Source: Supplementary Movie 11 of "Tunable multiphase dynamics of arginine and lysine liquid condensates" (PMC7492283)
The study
The authors mix positively charged homopolymers, poly-L-lysine (polyK) or poly-L-arginine (polyR), with uridine nucleotides or poly-uridine RNA in buffer. The mixtures condense into liquid droplets in a test chamber; there are no cells. They measure the droplets' material properties and study mixtures of the two polymers.

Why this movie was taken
It is one of a set in which polyR is added to pre-formed polyK droplets made with different anionic partners (UTP, or poly-uridine 10 or 50 nucleotides long). Here the partner is the 50-nucleotide RNA, pU50 (listed as 1.5 mM). Droplets normally settle for 2 h before an equal amount of 50-residue polyR is added during recording. Green is FITC-labelled polyK (about 10% labelled); purple (false colour) is Dylight594-labelled polyR (about 1% labelled). Spinning-disk confocal, single merged panel, about 1 s per frame; printed clock 0 to 442 s, with zero the first frame with detectable polyR signal. Scale bar 20 µm.

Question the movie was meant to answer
What happens to the polyK and polyR signals, and to the droplets, over time after polyR is added, and where?

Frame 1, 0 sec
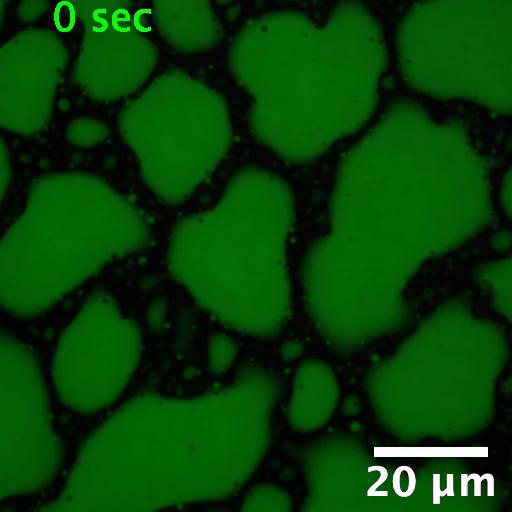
The system is a two-phase liquid made by complex coacervation: positively charged polyK and negatively charged pU50 RNA neutralise each other and separate into a polymer-rich condensed phase surrounded by a dilute solution. Weak, multivalent contacts between lysine amines and RNA phosphates hold the droplets together, and because these contacts break and re-form, chains can in principle move within droplets and exchange across their surfaces. PolyR carries the same charge per residue, but from other work its guanidinium groups bind RNA more strongly, adding hydrogen bonding and stacking on the bases. Adding it therefore tests whether a stronger cation arriving from outside shares the RNA with polyK, displaces it, or forms a separate phase.

At this moment the condensates are still essentially polyK/pU50. FITC-polyK fills each one evenly, with no shell or subcompartment apart from a few tiny dark specks, and is nearly absent from the solution between them. The large bodies, about 15 to 40 µm across, are lobed rather than round, probably because they have merged and spread on the chamber floor, where pinned edges resist rounding. Droplets of a micron or so persist in the gaps. PolyR is not yet discernible by eye, so this serves as the baseline.

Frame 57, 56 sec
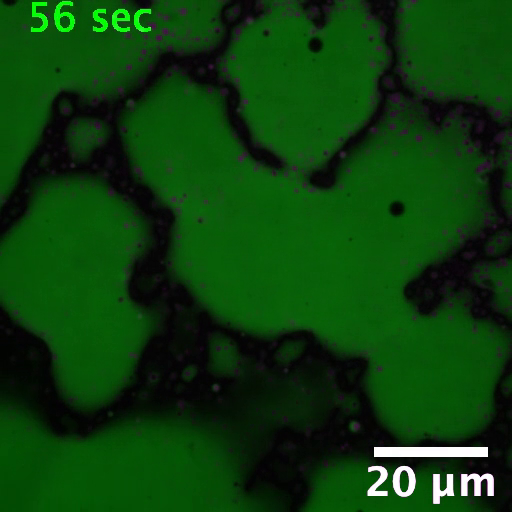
The polyK/pU50 bodies are coalescing while polyR first gathers as a thin rim just inside their edges and as small puncta. Mergers begin at the upper left by about 10 s, before polyR puncta are obvious, and larger ones follow until 47 s. Necks between bodies 15 to 30 µm across widen within about ten seconds, so the condensed phase is a mobile liquid. Why so many merge now is uncertain: polyR may be altering their surface or wetting, or the addition may have pushed them together. The lower body absorbs a small droplet at 19 s, and the arm so formed then thins to a faint polyK film by 56 s, probably as its liquid drains into the main body.

The rim appears along the upper bodies from about 23 s and soon breaks into puncta a micron or less wide, so polyR is probably condensing with RNA at the droplet surface. Other puncta form in the gaps. The large interiors gain no more polyR signal than the dilute solution, so there is no even uptake. FITC-polyK falls by about a fifth in a small gap droplet, and by about a tenth in the large bodies, consistent with polyK loss through a relatively larger surface. Two polyK-poor round cavities also grow inside large bodies from about 35 s, perhaps dilute-phase vacuoles caused by shifting composition.

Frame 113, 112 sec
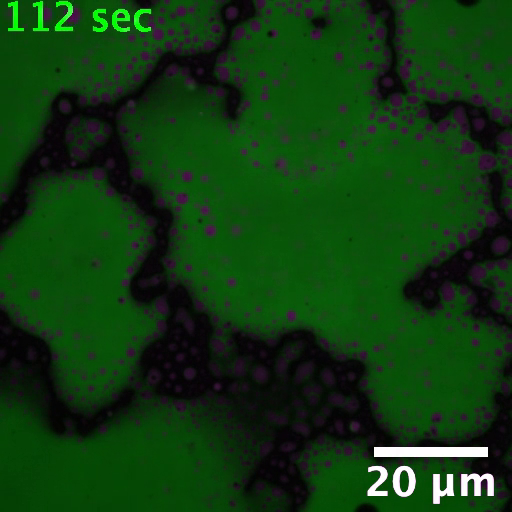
PolyR is condensing into a second liquid phase inside the polyK/pU50 bodies instead of mixing evenly with them. Its specks have become round domains up to about 2.5 µm across, with FITC-polyK visibly reduced where polyR is concentrated. They crowd the margins, where polyR enters, and are sparse deeper in. Since they lie within the polyK liquid and arose along its edge, the bodies' own RNA is a likely source: polyR is probably recruiting it from polyK nearby.

Small gap droplets have largely switched from polyK to polyR signal, consistent with exchange finishing sooner in small volumes. The thin polyK film left by the lower body's arm is also being replaced: polyR droplets condense all through it, each ringed by a fading residue of FITC-polyK.

The polyK phase still flows: the upper body's gap with its neighbour zips shut mostly by 93 s, leaving polyR domains strung along the former boundary. Both cavities swell to about 3.5 µm and then vanish, the upper one by about 80 s beside the body's edge. The other stops growing near 90 s and disappears between 103 and 104 s. So sudden an end suggests a dilute-phase vacuole that burst through the surface, perhaps out of plane, and not one that slowly refilled.

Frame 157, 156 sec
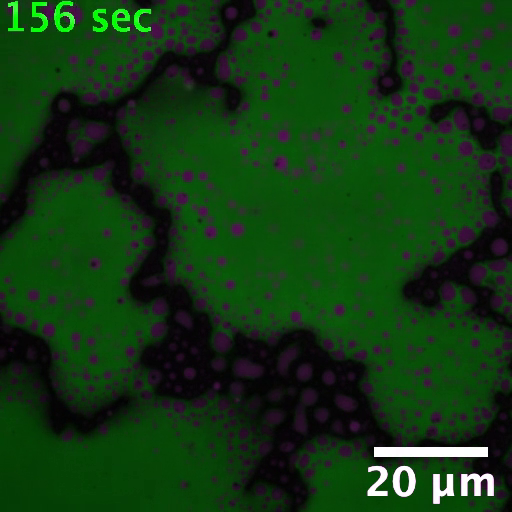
PolyR/RNA domains are now growing at the expense of the polyK phase, and where polyK volume is small the replacement is nearly complete. In the gap below the central body, a residue of FITC-polyK around the polyR domains fades by about 140 s, leaving separate polyR droplets in dilute solution. The small droplet between the upper-left bodies goes from many polyR specks to two larger domains with a little polyK between them. PolyK is probably released to solution as polyR takes its RNA, which supports the competition reading.

In the large bodies, polyR domains are enlarging, some beyond 2 µm, and becoming visible farther from the margins. Several faint ones sharpen almost in place, so growth by recruitment is likely, though settling into focus could contribute. Neighbouring domains at the margins also seem to merge. They stay round and distinct, so the two liquids remain immiscible. The bodies' outlines barely move and their interiors remain polyK-rich, suggesting that polyR supply, not reaction at the interface, limits conversion there.

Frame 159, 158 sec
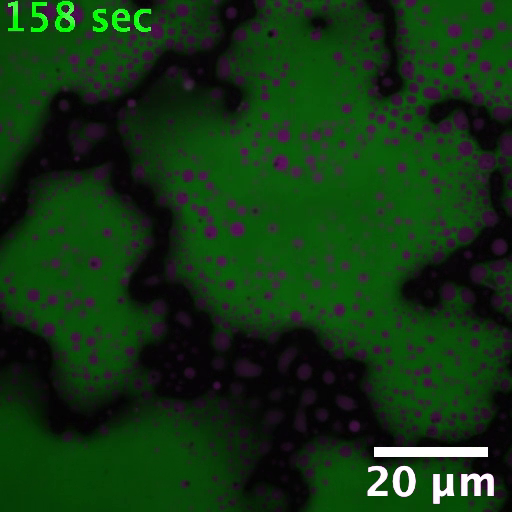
The condensates probably changed little chemically in these two seconds; the focal plane appears to have shifted, giving a new view of their depth. Between 156 and 157 s, polyR domains up to 1-2 µm across sharpen together throughout the central body's interior, while the margins blur and the polyR droplets in the gaps dim. Recruitment of polyR and RNA would not produce so many domains at once, and then almost none by 158 s. The fading polyK in the small upper-left droplet is likewise not evidence of release.

The new plane is probably higher: the low gap droplets fade and several polyK body edges draw in, as they would on domed droplets. PolyR/RNA domains thus lie at several heights within the polyK/pU50 liquid, perhaps having entered through the upper surface as well as the sides. This corrects the earlier notes: sparse interior domains partly reflected the plane viewed, so in-place sharpening is weak evidence for growth, and supply-limited conversion is less certain. The domains remain round and separate, still supporting two immiscible liquids.

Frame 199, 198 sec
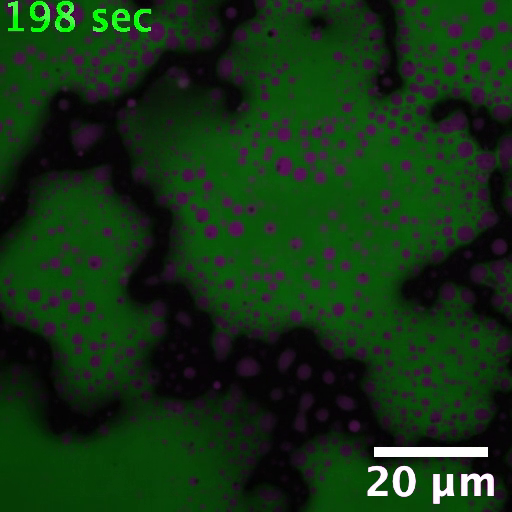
PolyR/RNA domains keep accumulating and coarsening inside polyK/pU50 bodies whose outlines hardly move. In the central body, a cluster of domains near its middle reaches roughly 2-3 µm, and faint domains nearby become distinct over tens of seconds. The total polyR signal still rises, but more slowly than before 156 s. Domains that can be followed without fusing widen only about 4% in 40 s, so recruitment of polyR and RNA to existing domains is now slow; those that become distinct may be growing or drifting into the plane. The polyK between domains stays bright, so conversion remains incomplete.

PolyR domains also fuse: the two in the small upper-left droplet become one, and a pair at the gap's upper edge merges into an elongated body. Several 2-3 µm gap droplets are still elongated after 40 s, whereas much wider polyK necks broadened in about ten seconds. This suggests polyR/RNA is the more viscous liquid, as expected from other work in which arginine-rich condensates are about a hundred times slower than lysine-rich ones (PMC12167954), although pinning on the chamber floor could also slow rounding.

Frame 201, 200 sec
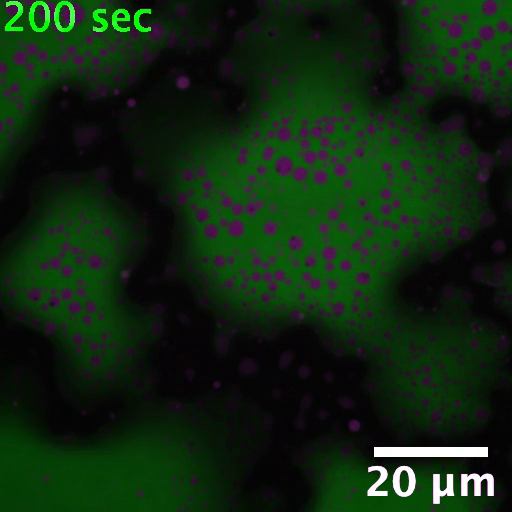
The condensates probably changed little chemically in these two seconds; the focus has again moved, apparently upward, over domed polyK bodies. Body edges blur and draw inward and most gap droplets dim, while dozens of polyR domains in the central body sharpen in place, too many at once for recruitment. Focus alone can thus make faint domains distinct, so the growth reported up to 198 s is less secure.

The depth view is informative. The central body's largest domains keep their positions and widths of about 2-3 µm, so they probably extend some way in depth. Sharp domains sit near the margins in the lower plane and further inward in this one, as expected if polyR/RNA lies near a sloping upper surface. The lower-left body, probably thicker, stays almost uniformly FITC-polyK. Both patterns favour polyR entering from the surface, with deep polyK/pU50 still unconverted. Several domains contain dark specks poor in both polymers, perhaps trapped dilute phase.

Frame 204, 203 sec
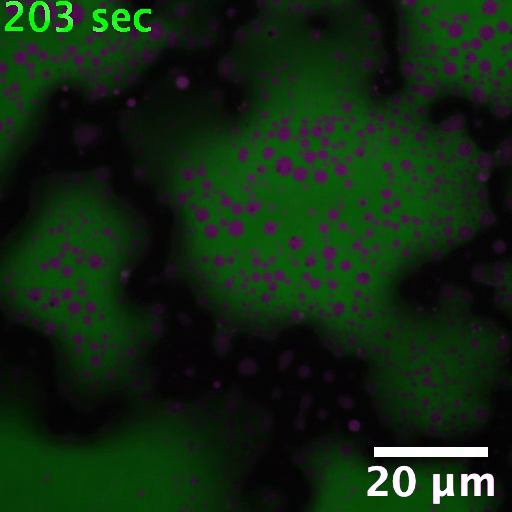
PolyR/RNA domains are fusing within the polyK/pU50 liquid, while overall composition barely changes over these three seconds. In the central body, two touching domains near the upper-left of the cluster, already joined at 200 s, contract toward a single short oval about 2 µm across. A second pair farther left, one partner carrying a dark speck, blends into one elongated domain that has not yet rounded. The focus drifts up slightly to 202 s and steps part of the way back at 203 s, which brightens the sloping body edges, but the neighbouring domains keep their positions and widths throughout, so focus is unlikely to explain either change.

Interfacial tension therefore still reshapes polyR/RNA within seconds: it is liquid, and coarsening by fusion is real. The earlier inference of high polyR viscosity from slow gap droplets now looks weaker; pinning on the chamber floor probably explains much of their persistent elongation. PolyR/RNA could still be the more viscous liquid. Most closely packed domains have not fused, perhaps because polyK liquid must first drain from between them.

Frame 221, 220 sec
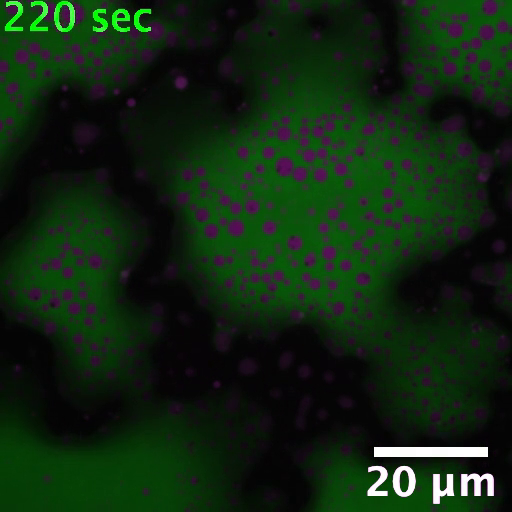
PolyR/RNA domains keep coarsening by fusion inside the polyK/pU50 liquid, with little sign of net conversion. In the central body, the elongated domain that formed around a dark speck by 203 s is now nearly round, and an oval one above it has also rounded. In the upper-left body, two small neighbours near the left edge appear to have become one larger domain.

The focal plane is nearly steady, so sizes can be compared. Isolated domains in the central body keep almost the same width, and FITC-polyK between them does not visibly fall. Recruitment of polyR and RNA is therefore slow on this timescale, perhaps because the nearby polyR supply is largely used up.

In the central gap, two-part polyR droplets stay elongated while the embedded domains round up, supporting pinning on the chamber floor. One bright gap droplet shifts, dims and vanishes by 209 s; it was probably floating and left the plane rather than dissolving. The lower-left body remains almost entirely polyK.

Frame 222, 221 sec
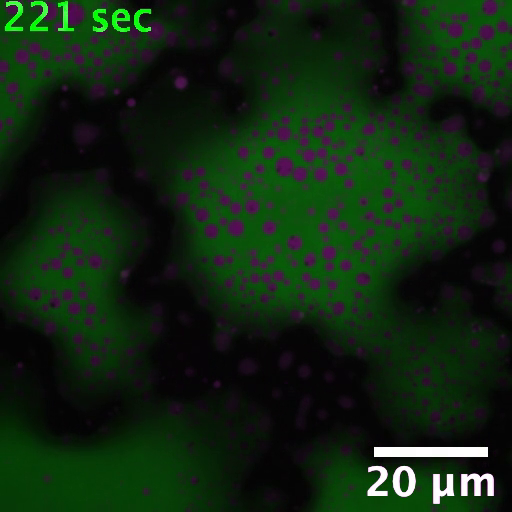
The condensates did not visibly change in composition over this second; the focus probably stepped slightly upward again. FITC-polyK dims at the sloping edges of the left and central bodies, and the polyR domains there fade together, while interior domains keep their positions and widths. A loss of polyK to solution would not be expected to blur edges and domains simultaneously within a second, so this fading is not evidence of conversion.

No fusion is visible. Closely spaced polyR/RNA domains in the left body remain separate, and the dark specks in two of them persist, so whatever is trapped there has not escaped. A small free polyR punctum in the lower-left gap moves a little under 1 µm, whereas similarly small domains within polyK/pU50 hardly move. This fits a more viscous polyK liquid holding its domains nearly still, though local flow in the gap could also have carried the punctum.

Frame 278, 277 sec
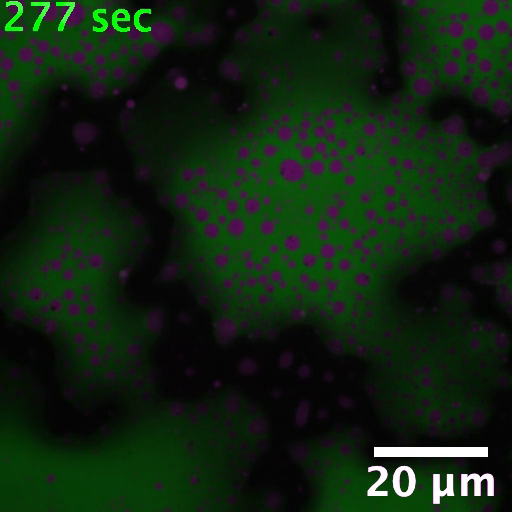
PolyR/RNA domains keep coarsening by fusion within the polyK/pU50 liquid, and film drainage seems to set the pace. In the central body, the largest domain and its touching neighbour stay distinct until at least 249 s, are joined by 258 s, and form one nearly round domain about 4 µm wide by 277 s. Its area matches the two parents combined, and isolated neighbours keep their widths to within a few percent, so fusion explains this growth without new polyR uptake.

The joined pair loses its elongation over roughly 10 s and is still slightly oval after 25 s, although polyK necks several times wider broadened in about ten. This partly revives the idea that polyR/RNA is more viscous, although weak tension between the two condensed liquids would also slow it.

Larger polyR domains also form along the margins, where an elongated one near the upper-right body becomes round. The focus settles slightly lower between 236 and 250 s, which sharpens gap droplets and may add to the brightness of these domains. Even so, FITC-polyK fades by about a fifth in the thin left-hand lobe but only a tenth in the central core, so thin parts of the polyK phase are probably shrinking. A curved gap droplet shortens and thickens, so its pinning is incomplete. The lower-left body's interior remains nearly all FITC-polyK.

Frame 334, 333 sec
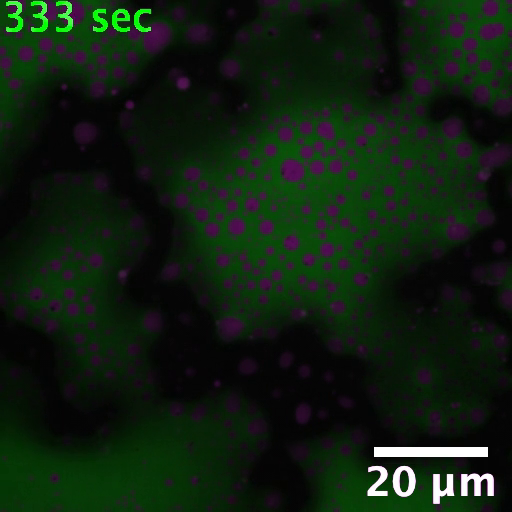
PolyR/RNA domains keep coarsening by pairwise fusion and take up little new polyR, while the polyK phase around them is thinning. Near the top of the central body's cluster, two neighbouring pairs are joined by 305 s; one product is round by now, the other still slightly oval and about 3 µm across. Pairs also become single domains at this body's left and right sides and in the lower-right body. At the upper-left body's margin two large domains join by about 305 s into the biggest one in view, still oval. One in the upper-right body is still elongated, so it probably fused recently. Unfused domains keep their widths, arguing against much new polyR uptake or rapid transfer from small domains to large ones.

FITC-polyK dims by about a tenth in the thick central and lower-left bodies but by about a third in the thin upper body. The gap droplets stay equally sharp and the body outlines hardly move, so a focal shift is not a good explanation and uniform bleaching cannot produce the difference. PolyK is probably leaving, and the thin lobes are flattening first, though some of their liquid may be draining into thicker parts. In the central gap, an elongated polyR droplet slowly shortens and thickens, showing that it is still liquid despite probable floor drag.

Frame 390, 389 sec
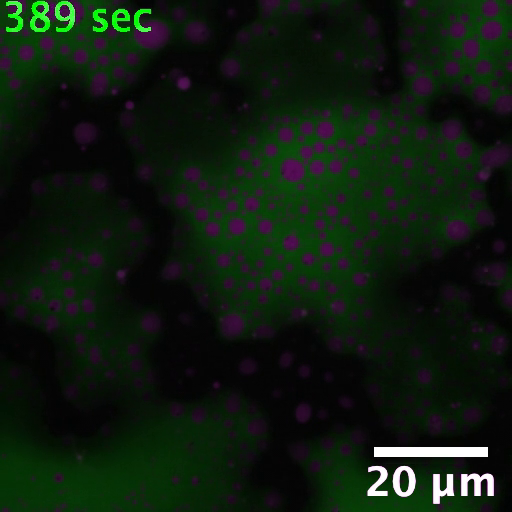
Coarsening by fusion continues at much the same pace, and FITC-polyK keeps falling around the polyR domains. In the central body, the oval polyR/RNA domain near the top of the cluster rounds up within about ten seconds, but few larger domains there fuse afterwards. Closely packed neighbours beside the largest domain stay separate for the whole interval, probably held apart by thin polyK/RNA films that drain slowly. Fusion is clearer in the upper bodies: two neighbours in the upper-right body become one slightly elongated domain, the previously elongated one there is now round, and a pair at the upper-left body's lower margin joins. The very large domain at that body's upper margin has rounded to about 6 µm, and large domains at the central body's margins also become rounder.

Unfused domains keep their widths and small ones persist beside them, so ripening by molecular transfer remains weak. FITC-polyK drops by about an eighth in the thick bodies, even the polyR-poor lower-left one, and by nearly a third in the thin upper body, with gap droplets still in focus. Bleaching may contribute, but it would act on thin and thick parts alike; release of polyK to solution is the likelier main cause. The two liquids remain immiscible.

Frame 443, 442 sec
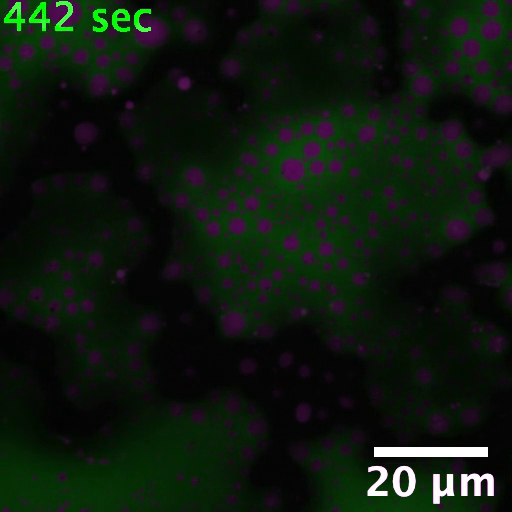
PolyR/RNA domains are still coarsening by fusion inside a polyK/pU50 liquid that is losing FITC-polyK ever faster. In the central body, two neighbours beside the largest domain are joined by 398 s and make a compact oval by 416 s. A second pair near the upper margin joins by 407 s and is nearly round by 442 s. Both products are close to 3 µm wide, roughly the combined size of their parents. A pair at the left side has also become one domain, and a smaller one nearby is still elongated, so it probably fused recently. Films between neighbours seem to drain and rupture at irregular times.

The largest domain and many unfused small ones keep their widths, arguing against rapid polyR uptake or ripening. FITC-polyK falls by about 15% in the thick bodies in under a minute. In the central core the loss has sped up from about 7% per minute before 300 s to about 17% per minute now. Bleaching under steady illumination would not accelerate, so polyK is probably dissolving as polyR holds its RNA. At the end of the recording the two liquids remain immiscible: polyR has converted the small droplets, while the large bodies keep a dimming polyK-rich matrix, now faint in their thin lobes, and are still coarsening.

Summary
PolyK and pU50 RNA form condensates through weak, reversible charge pairing, and incoming polyR competes for the RNA. From other work, lysine/RNA droplets are the more dynamic (PMC6606616) and arginine-rich condensates about a hundred times slower (PMC12167954). At 0 s FITC-polyK fills the droplets evenly. By 56 s the large bodies have merged extensively, and polyR has gathered as a rim and puncta at their edges and in gaps. By 112 s polyR forms round, polyK-poor domains inside the bodies, probably by taking RNA from polyK. By 156 s most small gap droplets have switched to polyR, while large bodies keep a polyK matrix. Focal shifts at 157 s and around 200 s show domains at several depths, so apparent domain growth across them is unreliable. From 203 to 442 s polyR domains coarsen mainly by fusion: two become one about 4 µm wide by 277 s, and one at a margin reaches about 6 µm. Unfused domains keep their widths, so little further uptake is evident. Meanwhile FITC-polyK falls, fastest in the thin lobes and increasingly quickly. The two liquids remain immiscible.

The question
The movie answers this in large part. PolyR first appears at droplet edges and in gaps (from about 20 s), then demixes into polyK-poor domains within the bodies (112 and 156 s), which fuse and persist (203, 277 and 442 s). Small droplets are largely converted by 156 s; large bodies become polyR domains in a polyK matrix, fewest in the lower-left body. PolyK probably leaves the large bodies too: between 221 and 442 s FITC-polyK falls by about a third in the thickest parts and by two thirds in a thin lobe, with focus nearly steady after 250 s, and the loss accelerates, which steady bleaching would not do. In the companion recording with the shorter pU10, the polyK phase disappears completely within about 160 s as FITC rises in the solution, so the pU50 bodies seem to be on the same path but slower. Released polyK is not seen directly in the solution here. RNA is unlabelled, so its transfer is inferred. The final equilibrium is not reached.

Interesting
First, the polyK bodies merge in a burst by 56 s, starting before polyR puncta are obvious, while two polyK-poor cavities grow to about 3.5 µm and vanish, one of them within a second at 104 s. PolyR may change surface tension or wetting and expel solvent as composition shifts; confidence is low, because mixing could also drive the merging. Adding buffer alone, or polyK in place of polyR, would test this, with z-stacks to follow venting.

Second, touching polyR domains can stay separate for over a minute, then fuse and relax with a time of about 10 s, becoming nearly round in about 25 s. Drainage of the polyK film between them probably limits coarsening (moderate confidence). Varying RNA length to change polyK-phase viscosity, measured by microrheology, should shift the waiting time.

Third, polyK loss speeds up and strips the thin lobes first, leaving polyR domains in place. Dissolution from the surface into a diluting solution would do this (moderate confidence), but drainage into thicker parts and some bleaching are not excluded. Z-stacks giving total FITC per body, and a field imaged only at the start and end, would separate them.

Dark specks also persist inside some polyR domains, one in the left body from 203 to 442 s; they may be trapped dilute phase or debris (low confidence).

